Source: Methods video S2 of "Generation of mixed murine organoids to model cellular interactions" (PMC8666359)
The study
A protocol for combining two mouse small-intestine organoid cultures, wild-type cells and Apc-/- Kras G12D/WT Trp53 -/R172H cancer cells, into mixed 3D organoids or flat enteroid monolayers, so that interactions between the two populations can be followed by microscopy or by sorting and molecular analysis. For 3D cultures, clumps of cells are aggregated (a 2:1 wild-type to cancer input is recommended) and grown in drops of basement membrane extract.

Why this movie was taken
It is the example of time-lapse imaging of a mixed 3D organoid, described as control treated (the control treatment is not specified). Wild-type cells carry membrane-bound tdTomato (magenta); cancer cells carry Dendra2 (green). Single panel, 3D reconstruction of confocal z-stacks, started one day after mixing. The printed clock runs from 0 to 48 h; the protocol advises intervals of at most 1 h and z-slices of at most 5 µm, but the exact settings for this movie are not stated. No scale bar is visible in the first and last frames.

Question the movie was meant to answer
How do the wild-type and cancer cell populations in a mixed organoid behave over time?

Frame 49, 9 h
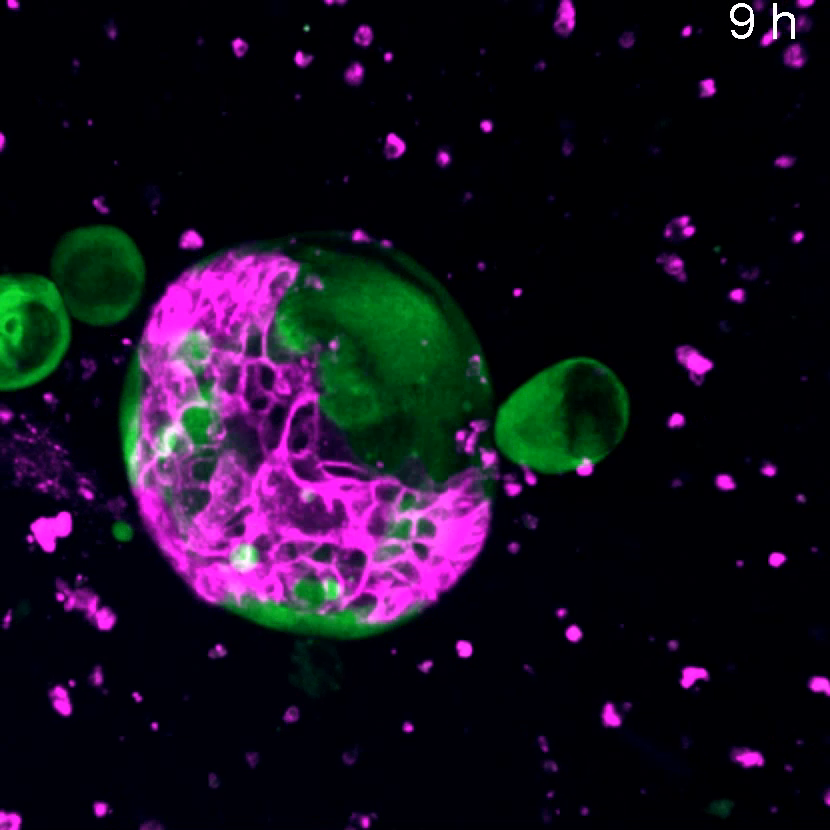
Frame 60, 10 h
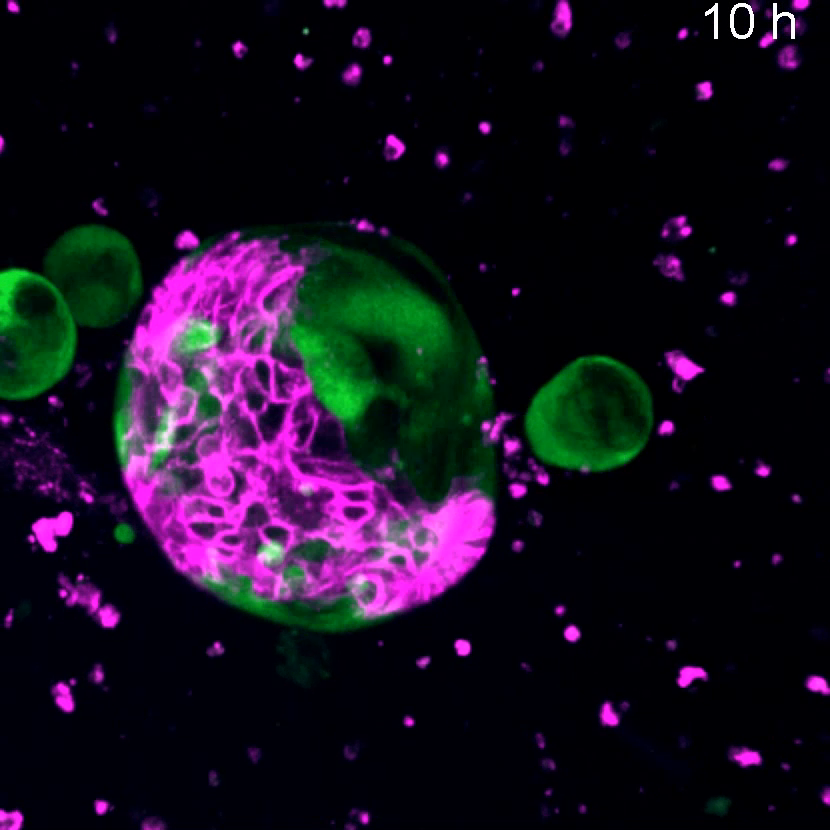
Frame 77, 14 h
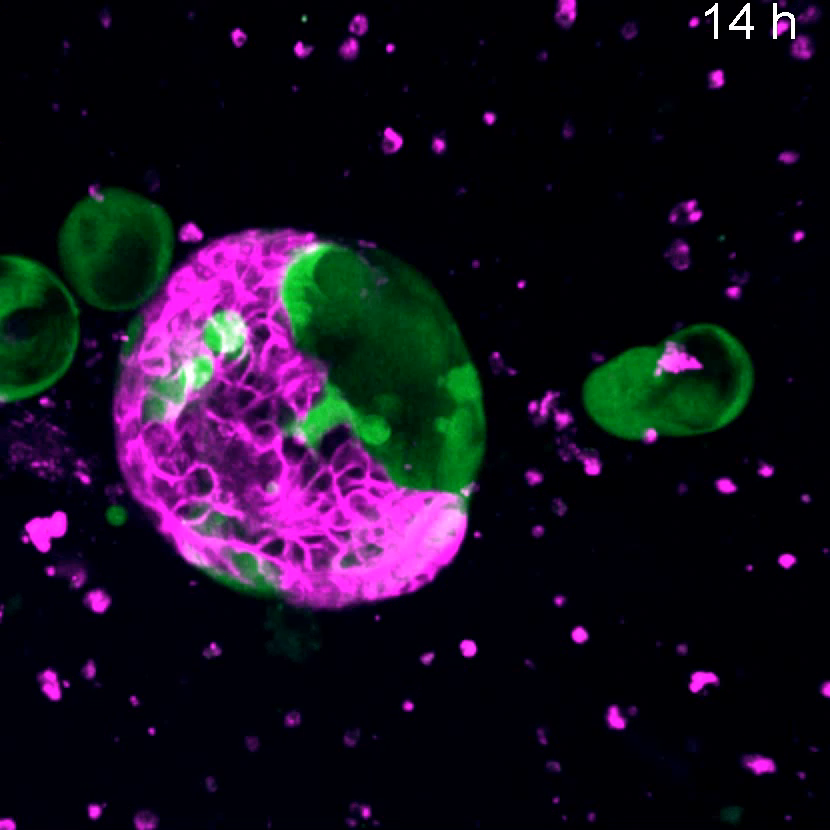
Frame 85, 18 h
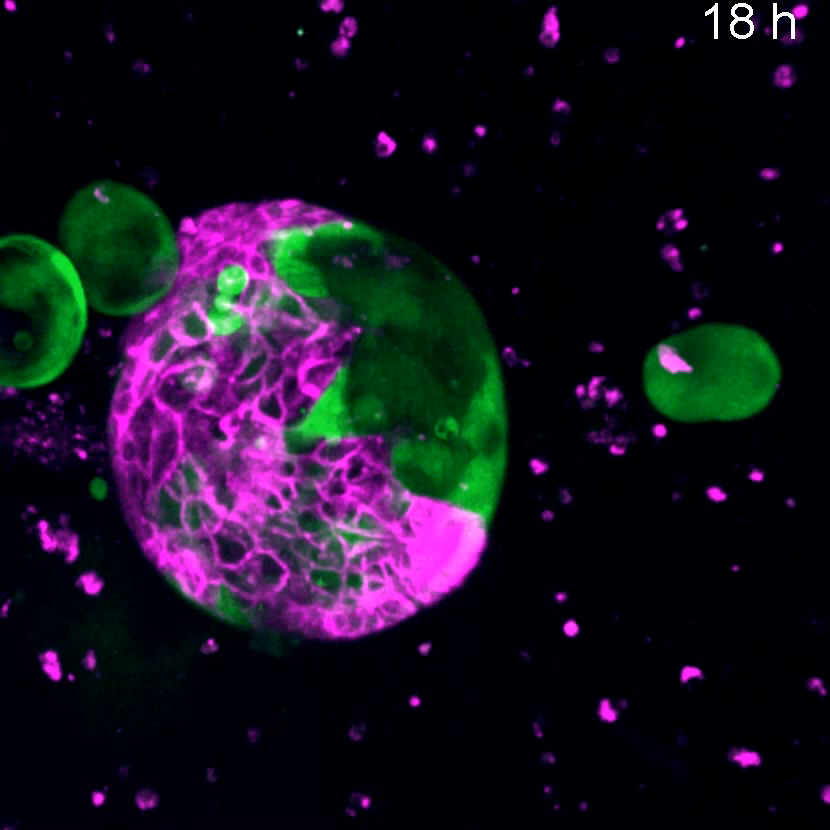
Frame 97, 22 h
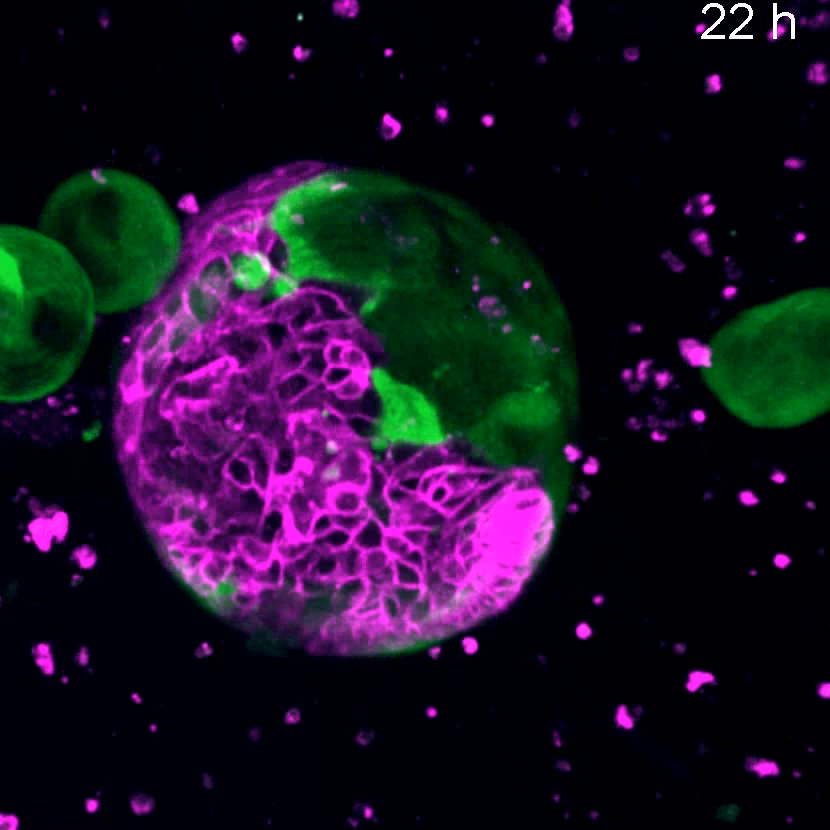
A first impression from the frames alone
A whole cancer cyst travels through the gel, pulling a landmark toward itself and then passing it. The side cyst leaves the mixed cyst by 10 h and keeps moving away until it leaves the field by about 27 h. By eye on the sheets it covers close to one initial mixed-cyst diameter. The tdTomato fragment that notes 8 and 9 call an attached tether seems to be gel debris present from 0 h. It sits ahead of the cyst, shifts slightly toward it from about 9 to 18 h, overlaps its front, middle and then rear, and is back near its starting place by 24 h. The cyst also tapers toward the fragment from both sides. A simple push from the expanding mixed cyst is unlikely: the side cyst kept advancing while the mixed cyst deflated at 12 h, and the gap widened. Inward movement of material ahead of the cyst looks more like traction on the matrix than pushing. Whole-cyst migration of Apc/Kras/p53 epithelium through the matrix would be worth knowing, and it corrects the tether reading.

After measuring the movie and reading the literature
A small cancer cyst travels through gel
One small hollow ball of gut cancer cells travelled about 120 micrometres through the gel in 15 hours, and some of the specks ahead of it shifted back toward it while debris behind it followed; whether it pulls itself along is untested.

The cause of the movement is untested: depth, beads, inhibitors and a second isolated cyst are all missing, and the other two movies, a fixed organoid and a monolayer, cannot supply them.

What is seen is one small cancer cyst that touches the mixed cyst, separates by about 10 h and crosses the gel to the edge of the field. It moves about 120 um between 5 and 20 h, about 8 um/h, while the gap behind it widens from 21 to 135 px (scale). The magenta fragment is not a tether. It is debris present from the first frame, reached, overlapped and left behind.

The first reader saw the fragment move toward the cyst. It does, but about 10 of 24 px is recoil shared by the field. With that removed, the fragment moved 15 px toward the cyst at 10 h and a second speck 10 px, more than any of 22 distant specks; a third, followed by seeded tracking, moved 17 px. That is 3 of 7 specks ahead. The other four stayed within background, and by 11 h three moved slightly away. The pull is therefore local, or the remaining specks lie at another depth.

Behind the cyst a debris trail advanced about 95 px (40 um) from 11 to 20 h, while a distant speck moved 3 px. Only one trail speck could be linked alone (+91 px); a speck nearer the mixed cyst moved +16 px in x, which argues against a simple push. After 16 h, however, that speck moved nearly as much as the trail, so the mixed cyst also pushes.

Two facts weaken the traction reading. During the mixed cyst's deflation the traveller mainly lengthened, and its large step came with re-inflation. It also swelled, pinched to an hour-glass and shrank, so squeezing through a soft channel, with debris carried in the vacated space, remains possible. I put active traction at about 55 per cent.

The source paper shows the cyst in Fig 9A but does not mention its travel; Figs 7 and 8 show other samples. Whole-organoid migration is known: about one in ten chicken gut organoids moves through Matrigel at 10-20 um/h. Mouse organoids of nearly this genotype were reported non-invasive without TGF-beta1. What remains new is one travelling mutant mouse cyst with debris displaced ahead and behind. It does not show how often such cysts travel, or that the mutations matter.

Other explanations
1) Mixed cyst pushes it (20 per cent as main cause). For: contact at 5-8 h; big step at re-inflation; debris moves outward as the mixed cyst grows, comparably to the trail after t13. Against: gap widens 21 to 135 px; a speck nearer the mixed cyst moved +16 px in x while the trail moved +91-95.
2) Pressure-driven squeezing through a soft channel (20 per cent). For: hour-glass at 14 h; area about 10,100 to 15,100 to 11,000 px; trail debris could be carried in fluid in the vacated channel, not in gel. Against: two or three front specks shifted back before the swelling at t12.
3) Drift, z-shift or perspective (5 per cent). For: shared recoil about 10 px. Against: distant specks fit a background within 10 px, the cyst moved about 270 px in x.
4) Cyst shrinkage drawing gel inward: area falls about 13 per cent at t9-t10, but the pull had begun at t8-t9. Contributory at most.
5) Tether or debris on the cyst wall: rejected; present from 0 h, reached and passed.

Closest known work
Nearest: PMC6514079 (opened), chicken embryo gut organoids: about 10 per cent move through Matrigel at 10-20 um/h, mean 292 um in 24 h, elongated; some hollow ones move; ROCK inhibition does not abolish it. Same: whole-organoid travel, similar speed and shape. Differs: chicken, some myofibroblasts, normal tissue; no marker displacement found in the passages read.
PMC8897192 (opened), mouse Apc/Kras/Trp53 organoids: not invasive on their own; TGF-beta1 triggers collective invasion and matrix contraction. Differs: sheets and strands, not an intact travelling cyst.
PMC7192581 (abstract only): tumour spheroids contract collagen.
PMC12714399 (abstract only): matrix deformation and rotational versus invasive migration.
Left as new: one mutant mouse cyst, with displaced debris ahead and behind.

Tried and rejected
Phase-correlation drift: unreliable because moving cells enter the strips. First background fit with lower-field specks only: extrapolated poorly; replaced, then repeated with automatic linking and 21-26 distant specks. At t8 only the fragment (+5.9) exceeds the distant maximum (5.1). Speck K moved away from the cyst in the first fit (-15 to -18 px) and slightly away in the better one (-4 to -6). Later residuals not used: background error 6-9 px. The neighbouring cancer cysts could not be segmented apart, so there is no cyst control. Cyst segmentation at t7-t8 imperfect. Trail linking of single specks mostly failed (1 over t10-t15). Kymograph shows cyst and trail advancing together.

